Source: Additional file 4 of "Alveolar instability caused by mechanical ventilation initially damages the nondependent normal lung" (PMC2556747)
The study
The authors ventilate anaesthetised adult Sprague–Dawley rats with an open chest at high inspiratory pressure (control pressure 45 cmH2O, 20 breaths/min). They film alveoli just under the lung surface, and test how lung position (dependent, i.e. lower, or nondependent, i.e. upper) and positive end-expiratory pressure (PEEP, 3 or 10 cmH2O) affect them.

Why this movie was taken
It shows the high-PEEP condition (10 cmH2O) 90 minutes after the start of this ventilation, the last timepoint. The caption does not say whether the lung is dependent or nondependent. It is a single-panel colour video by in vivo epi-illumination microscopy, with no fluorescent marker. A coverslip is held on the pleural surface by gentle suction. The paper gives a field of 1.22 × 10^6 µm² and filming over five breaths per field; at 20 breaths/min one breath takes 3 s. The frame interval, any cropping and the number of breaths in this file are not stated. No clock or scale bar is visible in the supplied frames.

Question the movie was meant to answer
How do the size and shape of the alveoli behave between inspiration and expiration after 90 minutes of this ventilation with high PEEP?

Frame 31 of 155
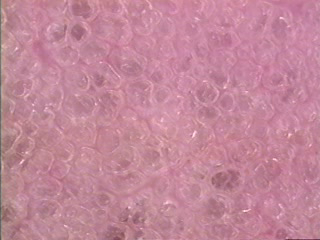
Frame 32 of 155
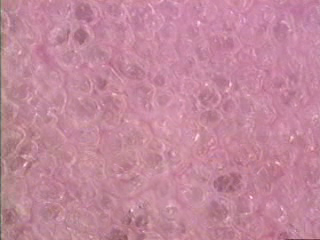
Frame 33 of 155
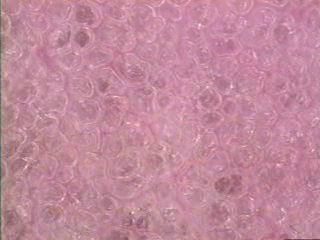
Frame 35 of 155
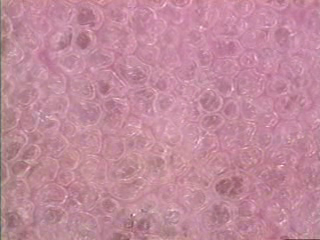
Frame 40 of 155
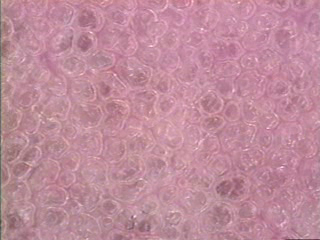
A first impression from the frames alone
Blood tone falls and returns once per breath, lagging tissue movement in both directions. The tissue blanches in frames 32-47 and 122-137 and recovers by about frames 65 and 155, a few frames behind the sliding. Septal capillaries probably empty and refill each breath, a cyclic vascular load that alveolar outlines do not reveal even though the sacs look stable. The usual explanation is alveolar pressure exceeding capillary pressure. An alternative the notes did not weigh is contact blanching: the inflating lung may press against the coverslip, as skin blanches under glass.

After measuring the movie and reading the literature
Lung surface pales with each ventilator breath
In all 12 ventilator breaths examined in four rat-lung movies the lung surface turned paler during inflation, and in the movies where motion could be tracked its red tone usually returned more slowly than the tissue slid back, probably because blood leaves and refills the small vessels, although no test here separates that from air filling deeper lung.

The lung surface pales once per breath: 2 of 2 breaths in the main movie and 12 of 12 over the four in vivo movies. Why it pales is not settled, because red cells, airway pressure, a non-contact view and a static colour standard are all missing.

In the main movie the red-to-green log ratio falls by about 0.07 against frame noise of 0.002-0.005. Tone trails the sliding by 2.6-2.8 frames on the way down and 1.7-1.8 on the way back, in both breaths. Both start back together, so this is slower kinetics. The lag repeats clearly in one other movie (file 3: 3 of 3 falls, 2 of 2 usable returns), weakly in file 1, and cannot be tested in file 2, where tracking fails.

The pale phase is inspiration: in file 2 collapsed alveoli are open in exactly that phase. Normal lung at gentle pressure pales as much as the main movie, so injurious pressure is not needed.

I think blood leaves the superficial vessels and refills, at about 60%. Registered tissue shows the change, so new tissue is not the reason. Outlines shrink by 2-3% when pale in 4 of 4 breaths measured in the main movie and file 3, so sideways stretch does not dilute the colour. In file 3 outlines are back to resting area about 5 frames after the nadir, yet some 60% of pallor remains at 6-8 frames and over a quarter at 20. Refill time differs by place and repeats between breaths in files 2 and 3, which a camera delay would not give.

Several results go the other way. In the main movie regional refill times did not repeat (r=0.17), and in file 2 tone recovers before structure does, so colour there largely follows collapse. The change is nearly uniform across rims and sacs, so septal emptying is not resolved. No reliable heartbeat appears. Air filling deeper lung could explain the main movie's speed. Contact blanching is untested; file 1 argues mildly against it. Opposed red and green with flat blue suggest some camera or encoder processing.

The paper, all five figures seen, reports alveolar size only. The biology is expected: on-off lung blood flow in ventilated rats (PMC10391157) and inspiratory loss of blood volume in pig lung (PMC7017942). What is left as new is a slow surface colour cycle in fields with stable outlines, a modest new case.

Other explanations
1. Deeper air: more air below the surface shortens the light path through blood with little change in blood content. About 25% as main cause, probably a contributor. For: uniform diffuse tone; the main movie's return constant (0.17-0.26 s) would fit lung emptying; regional refill times in S2 and S3 could be regional air emptying too. Against: S3 tone recovers for over 1 s after surface outlines return, though slow deep emptying is not excluded. No test here separates it from blood loss.
2. Contact blanching under the coverslip: about 10%. It is still blood leaving, by another force. For: suction-held glass (Fig 1); 2-3% contraction at inspiration may reflect loading or tilt. Against: S1 drops as much (0.072) at about 17 cmH2O peak with about 0.3% area change (1 breath measured). Contact load untested.
3. Camera white balance, exposure or encoding as sole cause: about 5%. For: blue flat with R and G opposed, near-uniform change; the dark strip at the bottom edge changed too (about 0.42 to 0.31), though chroma bleed contaminates it. Against: recovery constants differ among movies from the same stated camera model, and regional differences repeat in 2 of 3 movies tested. Left border moved only -0.01 but is a blanked edge.
4. New tissue entering or defocus: excluded as main cause; registered tissue shows the same drop and sharpness recovers while pallor deepens.

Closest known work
Nearest: PMC10391157 (opened), review: in rats at 45/0 cmH2O pulmonary flow stops in inspiration and surges in expiration ('on-off'), with likely alveolar capillary compression; 45/10 kept right-heart filling constant. Same: once-per-breath loss and return of lung blood in rats. Differs: heart and flow measurements, not lung-surface colour; here a high-PEEP open-chest lung still pales. 
PMC7017942 (opened): dual-energy CT, lavage-injured pigs; blood volume falls in inspiration in nondependent lung and rises in dependent lung. Same: within-breath blood loss, nondependent lung. Differs: scale, species, no surface refill kinetics; and S3, a dependent field, pales rather than reddens. 
PMC10070844 (opened), review: septal capillaries flatten with lung volume, patent at corners. Fixed tissue. 
PMC7145899 (opened), lung intravital review: capillary perfusion, paradoxical alveolar shrinkage, coverslip compression; no cyclic pallor in passages retrieved. 
PMC2206429 (opened), sister paper, same camera model: no pallor in passages retrieved. 
Left as new: only the surface colour cycle and its recovery time being slower than motion.

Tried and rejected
Focus as cause. Border strip as static reference: contaminated. First affine attempt returned nothing, redone in a check. Translation-only registration exaggerated rim/sac differences, mostly removed by affine registration. Heartbeat in tone: only a weak 2.75 Hz peak in S3, no frequency repeated elsewhere. S2 lag: tracking fails. S3 third return: field shifts. Regional refill time in the main movie: not repeatable, r=0.17. Searches 21, 22, 28-31, 34-36 found no paper on within-breath lung-surface pallor.

